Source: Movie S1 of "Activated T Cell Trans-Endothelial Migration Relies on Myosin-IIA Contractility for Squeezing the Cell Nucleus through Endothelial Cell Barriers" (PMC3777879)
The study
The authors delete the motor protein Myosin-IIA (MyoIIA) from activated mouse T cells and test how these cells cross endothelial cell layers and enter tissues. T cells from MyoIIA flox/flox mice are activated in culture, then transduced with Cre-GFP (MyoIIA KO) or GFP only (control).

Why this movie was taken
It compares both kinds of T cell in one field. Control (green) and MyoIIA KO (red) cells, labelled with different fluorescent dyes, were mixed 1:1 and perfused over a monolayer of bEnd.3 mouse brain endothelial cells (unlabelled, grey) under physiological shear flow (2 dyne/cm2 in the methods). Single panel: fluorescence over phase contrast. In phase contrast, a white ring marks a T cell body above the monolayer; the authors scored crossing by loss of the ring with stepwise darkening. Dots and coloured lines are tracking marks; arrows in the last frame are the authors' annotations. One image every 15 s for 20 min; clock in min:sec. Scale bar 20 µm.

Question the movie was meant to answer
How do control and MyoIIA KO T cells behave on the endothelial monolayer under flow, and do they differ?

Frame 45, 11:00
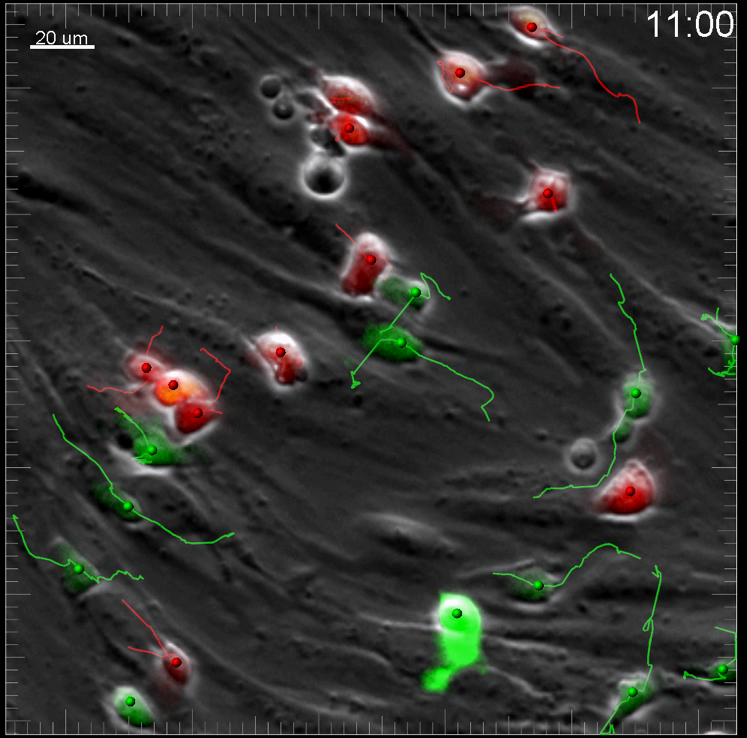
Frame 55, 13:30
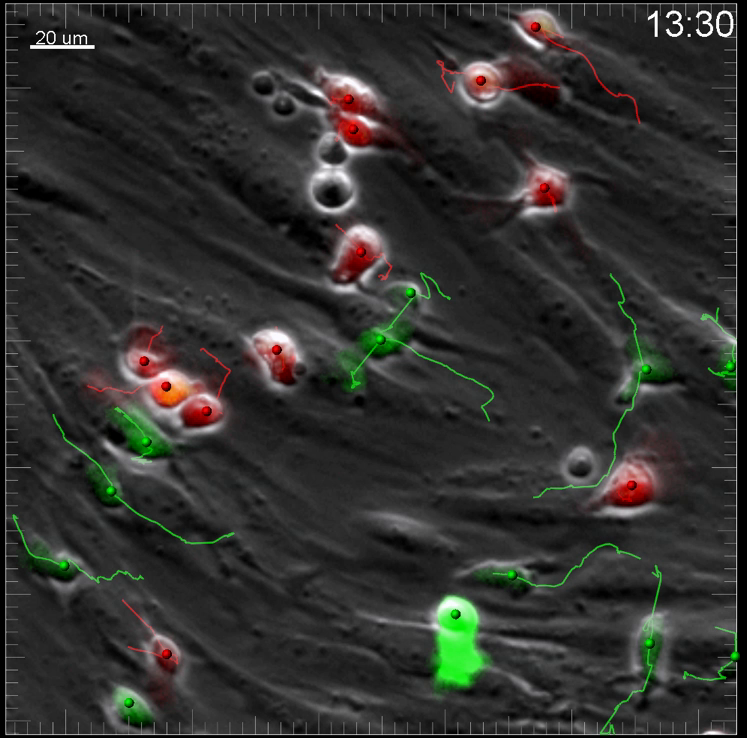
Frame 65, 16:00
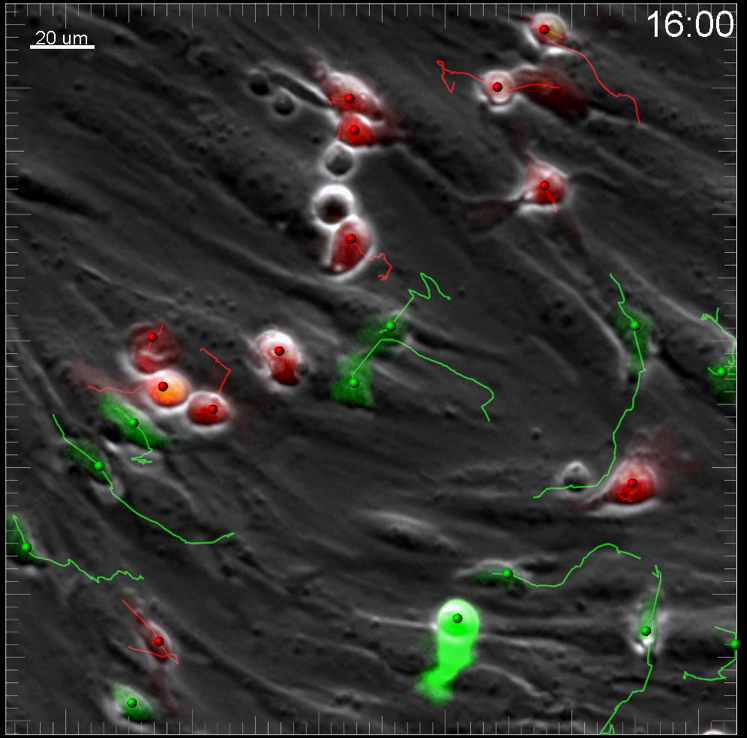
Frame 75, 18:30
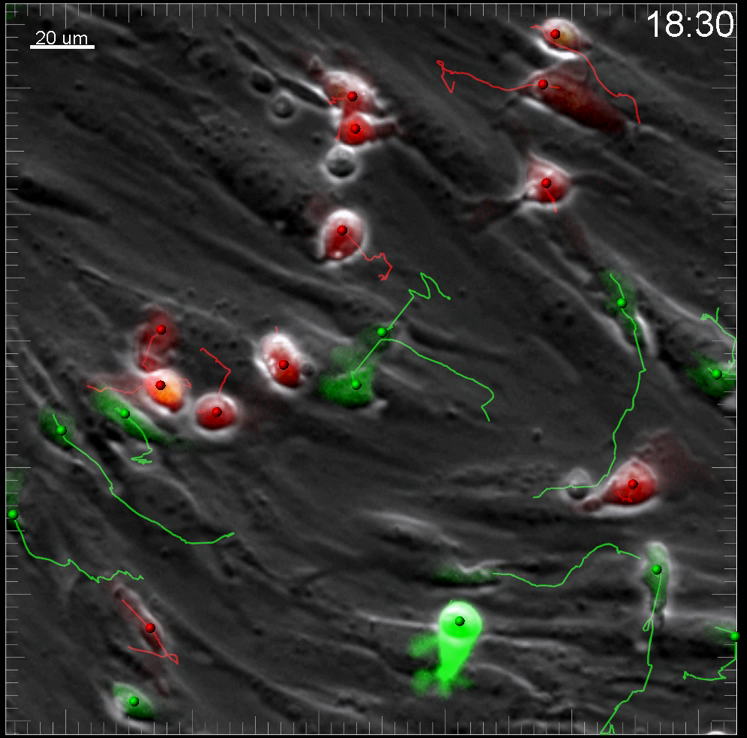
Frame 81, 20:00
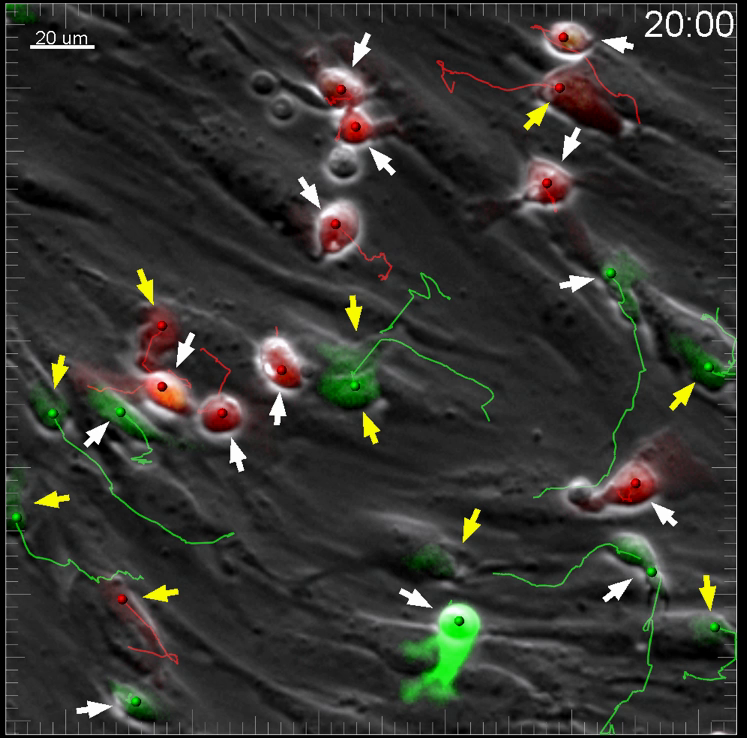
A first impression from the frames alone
A KO cell crosses by slow draining of its body followed by a quick final snap. Seen: the ringed body stays close to one place and shrinks over several minutes while the dark process beyond it swells. The last ring then goes in under about a minute, between 16:45 and 17:45, and the tracked centre jumps toward the process. Inference: soft cytoplasm may flow through a fixed small gap first, while a stiff part, perhaps the nucleus, holds up the end and then passes suddenly. MyoIIA may normally shorten the slow phase. The nucleus is not visible.

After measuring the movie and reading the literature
One mutant T cell's crossing quickens at the end
One T cell lacking myosin-IIA moved its contents under a vessel-wall cell layer over about five minutes and pulled in the last fifth to quarter faster in the final minute, but whether that last part was its nucleus or its tail cannot be seen, and normal cells can end the same way.

First, what cannot be decided: this cell carries no nuclear or junction label, so whether the nucleus or the tail crosses last is untested, and so is any effect of MyoIIA on the length of each phase.

A T cell entering tissue pushes a process under the vessel-lining layer and then brings its body through. In the one KO cell examined closely, the ringed body and dark process are joined, and the ring shrinks from about 12:00 and is gone by 17:45. The dye centre moves at 3.7-4.0 um/min until 16:45 and at 6.1 um/min in the last minute; the rear edge goes from 2.3 to 8.2 um/min. So the end is faster, modestly for the bulk and clearly for the rear. One measurement goes against a steady drain: the summed process signal rises 2.4-fold faster at the end. It is biased, because displayed total dye climbs about 30% from 13:30 to 17:30 as the halo disappears. About 20% of displayed dye remains at 16:45, or 25-28% if corrected for that bias. The jump of the tracked dot is a tracker switch, made while the ring is still visible, and the ring drifts about 14 um instead of staying put.

Is the remnant nucleus or rear? In 1 of 1 MyoIIA-GFP control movie, a large dark void sits on the process side while a small ball, labelled uropod by the authors, goes last (Movie S5, Fig 4A). The ring there also has a dark centre earlier, so the void is only presumed nuclear, and that cell is not KO. Fig 5A shows nuclei inside the rings of stuck KO cells, which favours the reader. I put rear retraction at 55%, nucleus-last at 20%, and geometry or display at 15%.

Is it special to the mutant? A fast ending was seen in 2 of 3 control crossings (S2 and S5 yes; one in Movie S1 no) and 1 of 4 KO crossings (the focal cell yes; two in Movie S1 and one in S4 no), mostly by eye. It is therefore neither KO-specific nor regular in KO. Counts are too few for a rate.

The paper already argues that cytoplasm passes without MyoIIA while the rigid nucleus is held back, with 20 min nuclear counts. Myosin II inhibition has also been reported to lengthen lymphocyte crossing in vivo. What is left as new is one cell's time course. Live nuclear dye in KO crossings would decide.

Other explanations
1) Nucleus, or its last part, passes in the final minute (the reader's reading). For: rear edge 3.5-fold and process gain 2.4-fold faster at the end; ringed KO bodies hold nuclei in Fig 5A. Against: small dye remnant, modest centroid change, S5 sequence. Not excluded: a deformed nucleus could straddle the gap. About 20%. 
2) Geometry and display only: a small sphere emptying at constant rate shrinks ever faster in diameter, and loss of the halo unmasks dye. For: displayed total rises about 30%. Against: the centroid still rises 1.5-fold. My power-law test of ring diameter was uninformative. About 15% as the sole cause. 
3) Gap opening or flow pushes the rest in: cannot be tested without a junction marker. About 10%. 
Tracker artefact explains the dot jump only, not ring loss.

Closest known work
Nearest: PMC3777879 (source, passages opened): cytoplasm first, nucleus limiting without MyoIIA. Left over: only the time course of one completed KO crossing. 
PMC6581778 (opened in passages): naive lymphocytes cross HEVs in 4-7 min with an hourglass shape; each inhibitor, blebbistatin included, lengthens TEM. Same: slower without myosin II activity. Differs: drug, naive cells, in vivo, and no slow/fast split in the passages read. 
PMC8218694 (opened in passages): subendothelial pseudopod then nuclear squeezing as steps of TEM, mainly in melanoma. 
Hits not opened: PMC6250837, PMC4796365, PMC11338266. Barzilai 2017 (nuclear lobes) was not found in the search; a memory lead only.

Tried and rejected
Circle fits of the ring hit bounds or hopped between halos, so diameter power laws (R2 0.86-0.88, all alike) were dropped. S5 ball segmentation merged with annotation arrows from frame 22, so only the late decline (2110 px at 6:45 to 320 px at 7:45) and the visual sequence are used; that decline is spread over about 1 min. S2 green is a threshold overlay, so phase brightness was used; its bright area falls from 188 px (3:00) to 111 px (4:00), then rises again to 138 (4:45) from edge brightness, so ring loss there also rests on the eye. My first report said total dye rises about 8%; that was too low (about 30% from 13:30 to 17:30, about 12% from 16:45 to 17:30). No spliced frames flagged between frames 40 and 80.

